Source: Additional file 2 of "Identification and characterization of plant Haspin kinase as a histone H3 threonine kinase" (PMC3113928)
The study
Haspin kinases are known from yeast and animals, where they act in mitosis. The authors look for the Haspin of the plant Arabidopsis thaliana (AtHaspin), test its kinase activity, and study where it is found in cells and in organs.

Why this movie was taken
It is one of several time-lapse recordings made to follow the protein inside cells of the intact plant. The plants are transgenic Arabidopsis (Columbia) carrying AtHaspin fused to GFP under its own promoter. The single panel shows a root tip in greyscale; brightness reports AtHaspin-GFP. There is no separate marker for DNA, microtubules or cell walls. Magenta arrowheads were added by the authors to point out cells they judged to be mitotic. Images were taken every 1 min with a 40× objective; the printed clock (h:min) runs from 00:00 to 02:59, over 180 frames. No drug or other treatment is mentioned. No scale bar is visible and the pixel size is not given.

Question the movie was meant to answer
Where in root tip cells is AtHaspin-GFP, and does its distribution differ between dividing and non-dividing cells or change over time?

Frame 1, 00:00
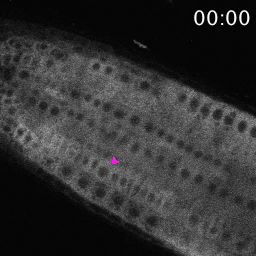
The Arabidopsis root meristem supplies the growing root with cells: lengthwise files, enclosed at the tip by the root cap, grow and divide mostly across their long axis, each new wall being built by a phragmoplast. In animal cells, Haspin phosphorylates histone H3 at threonine 3 during mitosis, which helps bring the chromosomal passenger complex to centromeres and so supports chromosome alignment. A plant Haspin doing the same would have to reach the chromosomes, so the movie asks where AtHaspin-GFP sits as cells pass through division.

At the start, most cells hold AtHaspin-GFP in the cytoplasm and largely keep it out of the nucleus: the files show a diffuse signal broken by regularly spaced, round dark bodies, about one per cell. These are probably interphase nuclei, since meristem vacuoles are usually small and irregular, though no DNA marker confirms it. A kinase kept outside an intact envelope would have little access to chromatin.

The cell the authors marked still has a rounded, signal-poor nucleus, larger and darker than the small ones beside it, so it is probably in G2 or prophase, with its envelope still in place. The closely spaced small nuclei may be recent sister pairs. In two places AtHaspin-GFP instead fills a space where a nucleus would be expected: farther along the marked cell's file, and in the cell at the end of one outer file. These cells may already be in mitosis, though a nucleus outside the focal plane would look the same. No chromosome- or spindle-shaped accumulation is evident.

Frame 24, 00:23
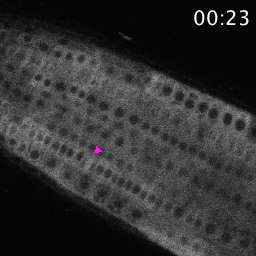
The marked cell has probably entered mitosis. Its rounded, signal-poor nucleus is visible at 00:03 but gone a minute later, and AtHaspin-GFP fills that place while neighbouring nuclei in the file stay dark. Nuclear envelope breakdown would do this, letting cytoplasmic kinase mix into the chromosome region. By about 00:06 this region is the brightest part of its file, about a fifth above the brightest cytoplasm nearby, which dilution into the nuclear space alone would not give. The kinase may be concentrating around the chromosomes and spindle, or the region may simply hold few organelles; no chromosome shape is resolved, so binding is unproven. From 00:20 the bright region narrows, and at 00:23 faint dark bodies at its ends may be daughter nuclei forming.

Three unmarked cells seem to be finishing division. Farther along the same file, two nuclei appear at 00:13–00:15 at the ends of a nucleus-free stretch, and a similar pair appears by about 00:18 in an inner file across the root. In the end cell of an outer file, a bright, nucleus-free patch narrows by 00:12 into a band across the file, with faint bodies on both sides by about 00:16. That band is probably the phragmoplast region between rebuilding nuclei. Neighbouring nuclei stay comparatively steady in each case, which argues against focus change alone.

Tissue drift and focus change also expose other nuclei, so new dark bodies elsewhere need not be divisions.

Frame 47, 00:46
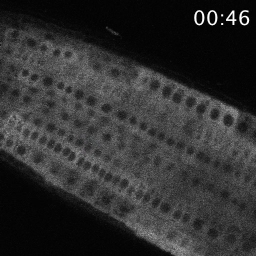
The marked cell has probably finished nuclear division and restored its interphase compartments. The two dark bodies, faint at 00:23, strengthen together and are distinct by 00:31, lined up along the file at opposite ends of the cell, each close to the nucleus of the next cell. They are therefore probably the sisters, even though each lies nearer to a neighbour's nucleus than to its twin. They remain so at 00:46, when the authors' arrowhead is gone.

The likely cause is new envelopes closing around the separated chromosomes, shutting the cytoplasmic kinase out again. If so, mixing with the chromosome region lasted roughly 20 minutes, a plausible length for mitosis in this tissue. Between the sisters AtHaspin-GFP stays in a narrow band across the file, about 15% brighter than the brightest other gap between nuclei in that file, and the band thins as the nuclei enlarge. This is where the phragmoplast builds the new wall, so the division probably ran across the file. The signal could mean recruitment to that region or organelle-poor cytoplasm caught between the nuclei. The end cell of the outer file keeps a similar band, but the unmarked sister pair farther along the marked cell's file has none that stands out.

The other files keep their signal-poor nuclei while drifting together, and no further cell convincingly loses its nucleus, so nuclear exclusion looks stable outside mitosis.

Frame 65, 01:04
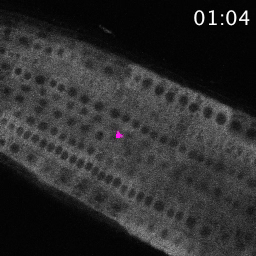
A new cell, deep in an inner file, has probably entered mitosis in an otherwise steady meristem. The authors mark it from about 00:59. Its small, moderately signal-poor nucleus, just beyond the arrowhead tip, is still present at 01:02 and gone at 01:03, and AtHaspin-GFP then fills the place. The nuclei on both sides in the file stay dark through that minute, so a focus change is unlikely; envelope breakdown, as in the first marked cell, would explain the abrupt loss.

Unlike the first marked cell, this one shows no clear brightening of the filled region above the cytoplasm that surrounded its nucleus. That fits mixing of an existing pool, and it suggests that the stronger signal seen earlier is not a constant feature of dividing cells. No chromosome-, spindle- or plate-shaped enrichment is resolved, though the signal this deep in the root is weak.

Elsewhere AtHaspin-GFP stays in the cytoplasm and out of the nuclei, which hold their order along the files as the tissue drifts together. The small, closely spaced nuclei also stay signal-poor, so exclusion appears to last well past any recent division rather than being a brief phase of nuclear reassembly.

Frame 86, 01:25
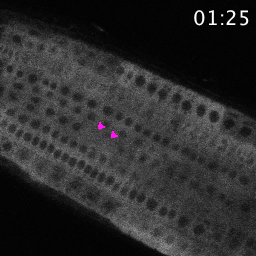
A second cell has probably entered mitosis, right next to the one already marked and in the same inner file. Its large, dark nucleus is still present at 01:09, a minute after the authors' second arrowhead appears, and at 01:10 AtHaspin-GFP fills the place. It still does at 01:25, while the nuclei of the next cells in the file stay visible, so a general focus shift is unlikely. Loss within about a minute fits nuclear envelope breakdown, which would let cytoplasmic kinase mix with the chromosome region; without a DNA marker, this is inference.

The first cell lost its nucleus about seven minutes earlier, and no sister nuclei are resolved in either cell by 01:25. Together the two cells form one continuous stretch without signal-poor nuclei. Adjacent cells entering division within minutes are perhaps sisters keeping a similar cycle phase.

The filled stretch is no brighter than the cytoplasm that surrounded these nuclei before, so here the kinase shows a loss of exclusion, with no resolved chromosome-, spindle- or plate-shaped enrichment.

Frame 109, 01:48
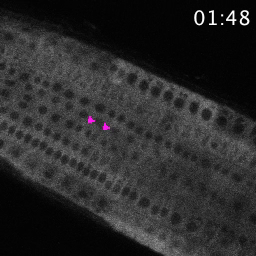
Both marked cells have probably finished nuclear division and are shutting AtHaspin-GFP out of their daughter nuclei again. At 01:25 the kinase still filled the stretch beside the arrowheads. From about 01:28–01:30 two small signal-poor bodies emerge at the ends of the cell that entered mitosis first, and from about 01:33–01:35 two more emerge in its neighbour. By 01:37 four bodies stand in line where two nuclei stood before, between flanking nuclei that stayed dark throughout, so a simple focus shift is unlikely.

New envelopes closing around separated chromosomes would explain it. Mixing lasted about 26 minutes in the first cell and 23–24 in the second, close to the first division seen, and the two cells left mitosis in the order they entered it. The middle two bodies nearly touch but are probably not sisters: separated chromosomes move to opposite ends of a cell, so one daughter from each cell comes to lie against the old wall they share. Both divisions therefore probably ran across the file.

Between each pair of sisters AtHaspin-GFP stays at about the level of ordinary cytoplasm, so any recruitment to the phragmoplast or cell plate remains undetected here.

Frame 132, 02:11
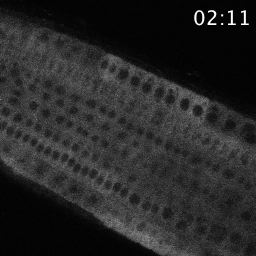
Both marked cells have completed nuclear division, as far as AtHaspin-GFP can report, and the kinase is back to its interphase distribution. All four daughter nuclei stay signal-poor in the same order while the tissue drifts, and the authors' arrowheads are gone by 01:57, consistent with this reading. The outer daughters are as persistent as the close middle pair.

Closed envelopes and resumed nuclear transport would keep the kinase outside, and the new nuclei probably clear or enlarge as their chromatin decondenses. The space between the middle two, which probably belong to different cells, becomes darker as they come to almost touch across the wall between those cells. The wider spaces between true sisters keep cytoplasmic signal, where the new walls should be forming, but no cell-plate signal is resolved there. Some of the gain in contrast could be a slight focus change, since nuclei in the adjacent file also sharpen.

Elsewhere the files keep excluding AtHaspin-GFP from their nuclei, and no new loss of a nucleus is convincing.

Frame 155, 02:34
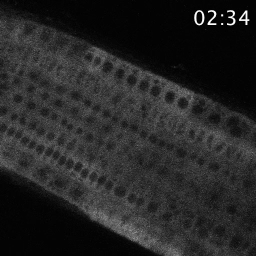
The meristem stays in interphase over these 23 minutes, and AtHaspin-GFP remains largely in the cytoplasm. The nuclei in both outer files and in the clearer inner files keep their order and stay signal-poor as the tissue drifts together. No cell convincingly loses its nucleus, and no new arrowhead appears.

The four daughter nuclei of the two inner-file divisions also persist, the middle two still nearly touching although they probably belong to different cells. Exclusion has therefore held for about an hour since all four became clear, as expected if closed envelopes keep the kinase out through early G1.

Just inside one outer file, a mottled file holds small, irregular signal-poor patches that shift in contrast, and small pockets beside neighbouring nuclei also change shape. These are probably vacuoles remodelling, or nuclei and vacuoles shifting through the focal plane. A nucleus changing state is possible, but nothing resembling a filled mitotic cell or a sister pair follows.

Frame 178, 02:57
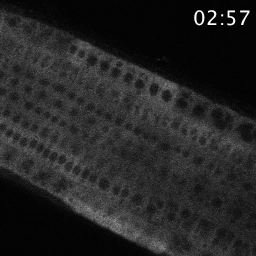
The meristem stays in interphase, and AtHaspin-GFP keeps its cytoplasmic distribution with signal-poor nuclei. The nuclei of both outer files keep their order and contrast. In the inner file where the recent divisions occurred, the overall signal is dimmer, but the four daughter nuclei can still be followed in the same order and exclude the kinase about as strongly as before. No nucleus is convincingly lost and no new arrowhead appears.

The files slide along the root axis together, and the spacing of nuclei in the outer files barely changes. The movement is therefore mainly whole-root displacement, perhaps driven by elongation outside the field, rather than measurable stretching of these cells.

In one outer file, small signal-poor pockets appear and change shape between the nuclei and the root surface within minutes, while the nuclei stay round. They are probably small vacuoles remodelling or crossing the focal plane. The larger, lobed dark areas farther along may combine nucleus and vacuole, so not every dark body should be counted as a nucleus.

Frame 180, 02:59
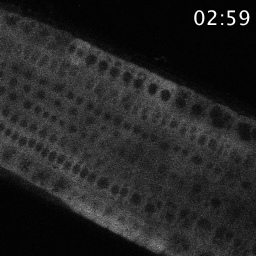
The meristem does not visibly change in these last two minutes. AtHaspin-GFP stays in the cytoplasm, the nuclei keep their order as the tissue drifts slightly, and the small contrast shifts in the inner files are no larger than the flicker between frames.

The exclusion itself is informative. Free GFP is known to enter plant nuclei readily, so signal-poor nuclei suggest that most of the signal comes from intact fusion protein. That fusion is probably too large to diffuse easily through nuclear pores, or is actively exported; the movie cannot separate these.

Over three hours, the most consistent difference between dividing and non-dividing cells is the temporary loss of nuclear exclusion, probably between envelope breakdown and reassembly. This would give the kinase access to histones in mitosis without needing new protein. Two cells went further, with a brighter mitotic region and then a bright band between the daughter nuclei, while the inner-file cells showed neither. Recruitment to the spindle or phragmoplast region is therefore possible, but so is crowding of cytoplasm where organelles are few. A small chromosome-bound pool could still be hidden in the diffuse signal, and histone phosphorylation was not measured.

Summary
The root meristem supplies new cells in lengthwise files, and its cells separate AtHaspin-GFP from their chromosomes for most of the cycle. In interphase the fusion fills the cytoplasm while probable nuclei stay signal-poor. Around mitosis this separation is temporarily lost.

The first marked cell lost its signal-poor nucleus between 00:03 and 00:04. AtHaspin-GFP filled the place, brighter than nearby cytoplasm, until daughter nuclei appeared at about 00:23; they were distinct by 00:31, with a bright band between them. Three unmarked cells, already without a visible nucleus at 00:00, probably formed sister pairs by about 00:18. In an inner file, two adjacent cells lost nuclear exclusion at 01:02–01:03 and 01:09–01:10. Their daughters emerged in the same order, at about 01:28–01:30 and 01:33–01:35, giving four nuclei in a row by 01:37.

The simplest cause is envelope breakdown, which lets cytoplasmic kinase reach chromatin, then reassembly, which shuts it out. From 01:37 to 02:59 no further nucleus was convincingly lost while the tissue slid together.

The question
The movie answers much of it. AtHaspin-GFP is mainly cytoplasmic in non-dividing cells, clear at 00:00, 00:46 and 02:34. Its distribution changes over time: the three marked cells lose nuclear exclusion within about a minute, stay mixed for roughly 20–26 minutes, then regain it. The authors' recording of this line at higher magnification shows the same sequence.

Enrichment beyond mixing is less certain. The first marked cell became about a fifth brighter than the brightest nearby cytoplasm (00:06–00:20), and it and the end cell of an outer file kept a bright band between daughter nuclei (00:12–00:46). The inner-file cells showed neither. The movie does not show binding to chromosomes, spindle or phragmoplast, because there are no DNA or microtubule markers, and focus changes make some unmarked divisions uncertain.

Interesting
1. Neighbouring inner-file cells entered mitosis about seven minutes apart and left it in the same order about five minutes apart. That both divided is fairly certain; that they are sisters sharing cycle timing is a guess. Their closest daughter nuclei probably belong to different cells, so spacing alone does not identify sisters. Lineage tracking with histone and membrane markers, comparing sisters with non-sister neighbours, would test this.

2. Exclusion persisted for more than an hour after the four inner-file daughters became clear at 01:37, so new nuclei restore a lasting barrier. Persistence is fairly certain; whether size or active export maintains it is unknown. Leptomycin B, mutated export signals and a nuclear-targeted fusion could separate these, and immunoblotting would check that the fusion is intact.

3. The bright mitotic region and the band between daughters may be recruitment to the spindle and phragmoplast, or cytoplasm crowded where organelles are few. In the authors' tobacco BY-2 recording, AtHaspin-tdTomato in the spindle region is about twice as bright as in outlying cytoplasm from envelope breakdown on, which fits either. Confidence that the brightening is real is moderate; its cause is open. The ratio of AtHaspin to an inert cytosolic fluorescent protein, alongside H3T3 phosphorylation staining, would test this.

